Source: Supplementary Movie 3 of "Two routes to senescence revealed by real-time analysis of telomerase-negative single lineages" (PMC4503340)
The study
The authors grow budding yeast (Saccharomyces cerevisiae, haploid W303 background) in a microfluidic device, switch off telomerase, and follow single cell lineages over many consecutive divisions.

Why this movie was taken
It is an example of one lineage of the TetO2-TLC1 strain (yT528), in which doxycycline represses the gene for the telomerase template RNA. Cells loaded in a chamber can divide and invade a narrow microcavity; the cell at its tip is the one followed, and it may be replaced by its daughter. Cells grew in the device for about 19 h before doxycycline (30 µg/ml) was added to the flowing medium. The printed clock probably includes this period, but this is not stated. Single panel: phase contrast (grey) overlaid with Cdc10-mCherry (red), a septin ring marker at the bud neck, present from bud formation to cytokinesis. One image every 10 min, 30 °C; clock 0 h to 153 h 40 min. No scale bar is visible in the frames supplied.

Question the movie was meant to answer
How do the timing of successive divisions and the state of the tip cell behave over time, before and after telomerase is switched off?

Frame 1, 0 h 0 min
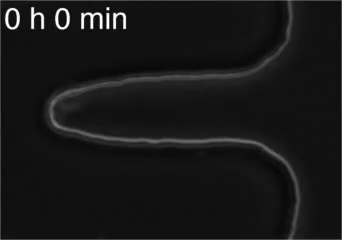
Budding yeast will grow here as a single tracked lineage inside a narrow, dead-ended microcavity. Each cell divides by assembling a septin ring at the site of a new bud. Cdc10-mCherry marks that ring from bud formation to cytokinesis, so the interval between successive losses of the ring measures one division cycle. In rich medium at 30 °C, healthy haploid cells typically take about 90 minutes. Crowding in the cavity pushes surplus progeny out through its open end, while the tip keeps one cell, or the daughter that replaces it.

Telomerase uses the TLC1 RNA as its template to restore the telomere sequence lost at replication. Doxycycline represses TLC1 in this strain, and from other work telomeres then shorten by roughly 3–5 bp per division, until a critically short one activates the Mec1-dependent DNA-damage checkpoint and cells arrest. The experiment asks whether that slowdown comes gradually, abruptly or in reversible episodes within one lineage.

At present no lineage occupies the cavity: phase contrast shows only its walls, with no cell outlines and no Cdc10 rings. Cells must still invade from the chamber. If the clock includes the roughly 19 h before doxycycline, the founders will arrive with telomerase active.

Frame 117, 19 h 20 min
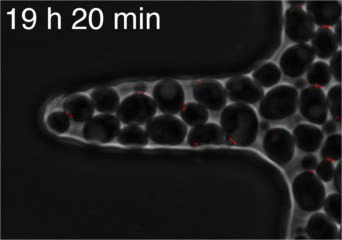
Proliferation has carried the yeast into the cavity: these cells are non-motile, so the expanding colony most likely pushes its front inward as it grows and buds. Chamber cells approach by 9 h 40 min, enter the mouth at about 11 h 40 min, fill half the cavity by 13 h and hold the tip by 13 h 40 min. Cdc10 rings at only some necks, with buds of many sizes, show an actively cycling, unsynchronised population. The tip turns over straight away: by 15 h a new bud with a Cdc10 ring faces the dead end.

The tip now holds a small cell joined to its larger neighbour by a Cdc10 ring, probably a large bud still attached to its mother. If so, the bud lies deepest and would inherit the tip after cytokinesis, the replacement of mother by daughter that the device allows.

If the clock includes pre-growth, doxycycline is only just arriving, more than five hours after the tip was filled. The cells look healthy, as expected: existing TLC1 RNA must first be lost, and telomeres should then take many divisions to become critically short.

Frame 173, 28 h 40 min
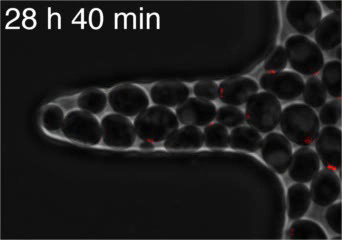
The tip lineage keeps cycling, and the daughter-for-mother replacement proposed earlier now has support. The ring seen at 19 h 20 min is gone by 19 h 40 min. The freed tip cell then makes a bud on its inward side, with Cdc10 at the neck from 20 h 20 min to 21 h 20 min. It next buds into the dead end, and when that ring goes, by 24 h, the daughter holds the tip.

That daughter grows for about three hours without a bud or visible ring before Cdc10 appears facing the dead end at 27 h. Its bud enlarges and loses the ring by 28 h 20 min, again leaving a small daughter deepest. Successive losses of the ring are thus about 2 h, 2 h 20 min and 4 h 20 min apart. The long one lies almost wholly in the unbudded phase, which fits a small daughter growing to the size needed for Start, so it need not signal damage.

Replacement resets replicative age, while telomere loss still passes to the daughter. If doxycycline began at 19 h, four divisions would remove only about 12–20 bp from telomeres typically near 300 bp, probably too little to trigger a checkpoint.

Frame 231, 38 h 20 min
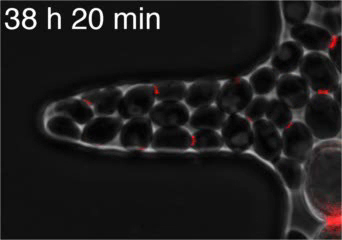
The tip changes hands to a neighbour's bud, so the deepest cell is not always the daughter of the last one. At first it is: the tip cell buds at 30 h 20 min and its daughter holds the tip when the ring goes by 31 h 20 min. That daughter grows unbudded until about 34 h 40 min, then assembles a ring on its inward side. Meanwhile the cell beside it sends an elongated bud along the wall, with Cdc10 at its inward neck. By 35 h 40 min that ring is gone and the bud has the tip, displacing the former occupant. The newcomer buds into the dead end from 36 h 40 min and its ring is gone by 38 h. Rings come and go elsewhere, so there is no population-wide arrest.

One cell in the chamber, outside the followed lineage, behaves differently. It is several times larger than its neighbours, with very strong, broad Cdc10 signal at its edge, probably an enlarged bud neck. Large cells appear nearby from about 32 h. Growth without division suggests a cell-cycle block, from replicative ageing of a retained mother or from DNA damage. About seven divisions along the tip since 19 h would have cost some 20–35 bp, so telomere crisis seems unlikely.

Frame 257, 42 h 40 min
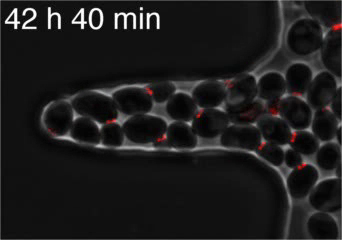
The tip lineage is still dividing at a near-normal pace. A Cdc10 spot faces the dead end at 39 h, and small tip cells bear rings at 40 h and 40 h 40 min. By 41 h 20 min the tip cell has no ring. It enlarges unbudded, then shows a new Cdc10 patch at the dead end by 42 h 40 min. That probably spans the end of one cycle, a growth phase and the start of the next. Daughters are born small and typically must grow before committing at Start, so this pause needs no checkpoint.

One mid-cavity cell looks abnormal. A distorted, phase-bright profile appears at 40 h, and from 40 h 40 min a cell there, probably the same one, has diffuse red signal instead of a clean ring. It may be dying, with mislocalised Cdc10 or autofluorescence. Neighbours' growth probably pushes it to the mouth, where its signal is weaker. The giant chamber cell has left view by 40 h 40 min, fate unknown. One sick cell amid active budding does not indicate telomere crisis.

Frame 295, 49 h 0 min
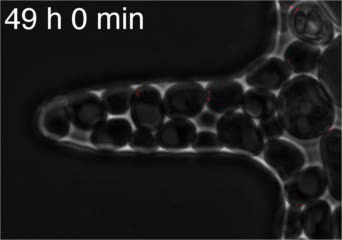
The cavity population keeps dividing, while a cell pair near the mouth shows a division that fails. By 43 h 20 min two large cells there share a Cdc10 ring, and both enlarge while it persists to 46 h, longer than a normal budded phase. This resembles a large-budded G2/M arrest, in which growth continues while mitosis is held. At 46 h 20 min the ring vanishes in the same step as the outer partner turns wrinkled and phase-bright. The ring therefore probably goes because that cell dies, not because the pair divides. The other stays giant, with pale compartments that are probably vacuoles. Ageing or DNA damage could explain this, so it does not show telomere failure.

The tip lineage divides twice, about 100 minutes apart. A tip bud seen at 46 h 20 min carries a faint neck ring until 47 h, gone by 47 h 20 min. The next ring appears at 48 h and is gone by 49 h.

Cdc10 dims everywhere in one step at 43 h 20 min, when the display changes, so a missing ring no longer shows an unbudded cell. The tip cell enlarges without a visible ring until 46 h, and its cycle there cannot be timed.

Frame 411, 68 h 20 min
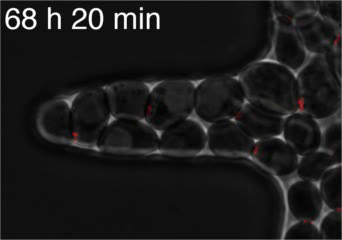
The tip lineage keeps dividing, but its budded phases begin to lengthen while neighbours become giant. A ring at the tip cell's inward side is gone by 50 h 40 min. Buds into the dead end then hold Cdc10 from 51 h 20 min to 53 h 20 min and from 54 h 20 min to 55 h.

The tip then changes hands again. A neighbour's bud, with Cdc10 at its neck from 56 h 20 min to 59 h 40 min, elongates along the wall and takes the dead end, confining the former tip cell and its own bud below. The newcomer divides by 62 h. The rings at 65 h 20 min and now belong to different cycles: the first goes by 66 h 20 min, and a bud facing the dead end carries the second from 66 h 40 min.

Nearer the mouth, growth is outrunning division. Large cells with rings at 58 h 40 min precede a giant one at 62 h with an intense neck ring. Outside it, a pale, apparently shrunken cell still joined to a small partner by a broad Cdc10 band has probably died before separating. Both have left by 65 h 20 min, probably pushed out.

The cavity now holds fewer, larger cells. About 16–18 divisions along the tip since 19 h would have removed some 50–90 bp, making telomere-triggered delays more plausible; ageing or other damage remains possible.

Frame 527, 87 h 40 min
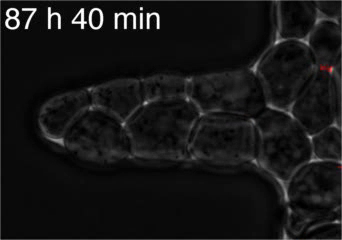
The tip lineage now runs through consecutive prolonged cycles and still divides after each. The ring assembled at 66 h 40 min lasts until 69 h 40 min. The next bud holds Cdc10 from 70 h 20 min to 75 h 40 min, and the one after from 76 h 40 min to 82 h 20 min, while both partners grow large. Budded phases of five to six hours fit a G2/M checkpoint hold. A new ring follows each loss within about 40 minutes, so the delay lies mainly in the budded phase. The fourth budded phase, 83 h to 84 h 20 min, is near normal. In other telomerase-negative lineages, runs of long cycles are attributed to adaptation, and a return to normal timing to repair (PMC8502270).

The newborn tip daughter does not keep its place. From 85 h 20 min a neighbour squeezes along the wall, and by 86 h 20 min another cell holds the dead end.

Cells around the tip become larger and more granular; a shrunken, phase-bright mid-cavity cell at 81 h 20 min is probably dying. No cavity ring is visible from 86 h 20 min, but the display changes there, so faint rings may be hidden. Roughly 20–22 divisions since presumed doxycycline addition, or some 60–110 bp, make short telomeres plausible, but the frames do not measure them.

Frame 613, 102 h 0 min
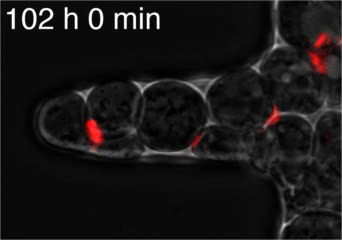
The tip lineage is now in its longest cell-cycle hold, probably a G2/M arrest. Its bud site gains Cdc10 at 94 h and the same neck keeps it to 102 h, while the bud grows almost to its mother's size. Neck Cdc10 signal rises about sixfold from 94 h 20 min to 101 h 40 min under an unchanged display. Mec1 signalling could block anaphase while growth continues, and without mitotic exit the septins are not dismantled. From about 97 h a lobe also grows from the neck beneath the mother, perhaps a second bud made without division; two structures may then share the bright neck.

A different pause preceded it. From 86 h 20 min to 92 h 40 min the cavity cells show no ring or new bud and barely move, and chamber rings are sparse. Rings then return at several cavity necks from 93 h and at the tip at 94 h. Such a collective pause and restart suggests a shared cause, such as medium supply, as much as independent telomere arrests.

Nearer the mouth, a giant granular cell collapses between 94 h 40 min and 95 h 20 min, so it probably died. Another neck holds strong Cdc10 for more than 7 h.

The tip hold fits a telomere-triggered arrest following the earlier ones; ageing or other damage remains possible.

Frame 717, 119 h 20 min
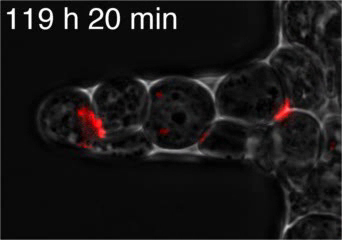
The tip lineage has probably entered a terminal arrest, and its cells now look as if they are failing. The mother–bud pair keeps the same neck Cdc10 throughout, extending the budded phase to at least 25 h 20 min, with no division and little further growth. This is far longer than the earlier holds of five to six hours, so neither repair nor adaptation seems to have released it.

Neck Cdc10 stops accumulating at about 105–107 h. From 110 h 40 min the tip cell turns granular, and from about 114 h 20 min Cdc10 spreads from the neck into it and along its wall. This suggests septin disorganisation or loss of cell integrity, not normal ring clearance at cytokinesis.

The giant cell behind the tip pair gains a dark round body by about 105 h and Cdc10-channel spots from 113 h 20 min, perhaps aggregates or autofluorescence. At the mouth, a granular cell's signal becomes diffuse and is nearly gone by 114 h 20 min, probably marking death. Little is displaced, because growth has stalled locally. Telomere crisis fits; starvation is less likely to hold cells budded, but ageing or poor flow remain possible.

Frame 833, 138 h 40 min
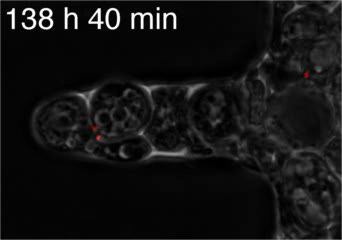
The arrested tip lineage has probably moved from holding to deteriorating, without dividing. The tip pair keeps its neck Cdc10 to 130 h, at least 36 h after the bud began. From about 125 h to 128 h that signal falls by roughly a third and breaks into two masses while the display is unchanged, so septin loss had begun. The cell behind the tip fills with round bodies from 128 h 40 min, probably swollen vacuoles.

At 130 h 20 min Cdc10 drops everywhere in one step, leaving two small tip remnants. Image brightness also drops then, so much of that loss reflects the display. The mouth cell appears condensed around phase-bright contents and chamber cells are rearranged in the same step, so time may be missing from the record there. The two remnants then stay put, and no new bud forms.

A later collapse is clearer. Between 131 h 20 min and 131 h 40 min the giant mid-cavity cell abruptly shrinks and turns dark and granular, and the cell beside it also collapses, suggesting lost turgor and death. The mouth cell's Cdc10 is gone by 137 h.

Terminal telomere failure could explain the long arrest. Deaths of adjacent cells could reflect similar telomere histories or a shared stress, such as interrupted flow.

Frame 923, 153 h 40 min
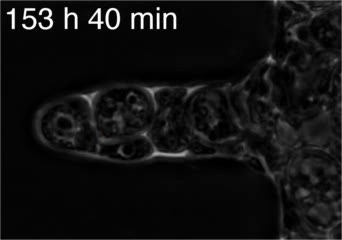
The followed lineage has almost certainly ended, dying without completing its last division. The two Cdc10 remnants at the tip neck stay nearly unchanged until 150 h 20 min, about 56 h after that bud site appeared. They are almost gone by 151 h and undetectable by 153 h. In the same step, the cell behind the tip loses its rounded, vacuole-like bodies and shrinks slightly around irregular contents. This simultaneous change suggests that vacuoles and membranes failed, rather than that mitotic exit dismantled the ring. No new bud follows.

Because that cell kept its outline and internal bodies from 131 h until then, it probably died only now, many hours after its giant neighbour in the cavity collapsed.

In the chamber, a giant smooth cell stays swollen until 145 h 20 min, then is replaced by smaller, angular profiles by 146 h, probably after bursting; a nearby Cdc10 spot vanishes shortly before.

Overall, early cycling gave way to consecutive long holds that each ended in division, a near-normal division, a shared unbudded pause, then permanent arrest and death. That sequence fits telomere failure, but ageing or shared stress cannot be excluded.

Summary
Budding yeast divide by building a septin ring at the bud neck and dismantling it at cytokinesis, so Cdc10 persistence reports the budded phase. Without telomerase, telomeres should shorten each cycle until a critically short one triggers Mec1-dependent arrest.

Cells occupied the cavity tip by 13 h 40 min. Until about 62 h the tip kept dividing, with budded phases mostly of one to two hours. Daughters usually replaced mothers, but neighbours' buds took the tip at about 35 h 40 min and 59 h. Neighbours included giant or dying cells from about 38 h. The tip's budded phase then lengthened: about 3 h from 66 h 40 min, over 5 h from 70 h 20 min and nearly 6 h from 76 h 40 min, each ending in division, followed by a near-normal one at 83–84 h 20 min. Another cell then took the tip. The cavity paused unbudded from 86 h 20 min to 92 h 40 min. The tip's next bud, begun at 94 h, never separated. Its neck Cdc10 spread from 114 h, broke up from about 125 h and vanished after 150 h 20 min as the cells died.

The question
Largely yes for timing, not for cause. Early losses of the tip ring are about 1 h 40 min to 4 h 20 min apart, the longest interval being mostly unbudded growth of a small daughter. From 66 h the delay shifts to the budded phase, in consecutive holds that still end in division. One division is then near normal, and the final arrest is permanent. This is not a smooth slowing; it resembles lineages with non-terminal arrests described elsewhere (PMC8502270, PMC11762778).

About 20–22 divisions followed presumed doxycycline addition, some 60–110 bp of loss at 3–5 bp each (PMC13168691). This count is approximate: rings were too dim around 43–46 h, crowding hides some parentage, and cells were judged every 20 min. The tip was occupied for just over five hours before 19 h, so "before" is thinly sampled. Display steps at 43 h 20 min, 86 h 20 min and 130 h 20 min change Cdc10 brightness and may hide breaks in the record. The paper's telomerase-positive movie still shows small, dividing tip cells at 96 h, so the device alone does not cause this decline. Telomere length is not shown.

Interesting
Neck Cdc10 does not rise in every hold. During the final arrest it grew about eightfold between 94 h 20 min and 107 h under one display setting, then spread; in the 76–82 h hold it levelled off after about three hours, and in the 70–76 h hold it faded before division. A lobe growing at the final neck, perhaps a second bud, may contribute. Confidence is moderate for these necks, low for a general rule. Quantify Cdc10 at fixed exposure against neck width, rebudding and arrest duration.

The lineage passed several holds, then one nearly normal cycle. This could reflect adaptation until repair succeeded. Confidence is moderate for the timing, low for the mechanism. Follow Rad52 foci and Rad53 activity, and test adaptation-defective *cdc5-ad* cells.

Cavity cells paused together at 86–93 h and resumed budding within about an hour, and the pause begins at a display step. A shared disturbance, such as interrupted flow, could contribute to the later arrest. Confidence is moderate for the shared pause, low for its cause. Compare telomerase-positive cavities on the same chip, with a flow tracer and viability dye.

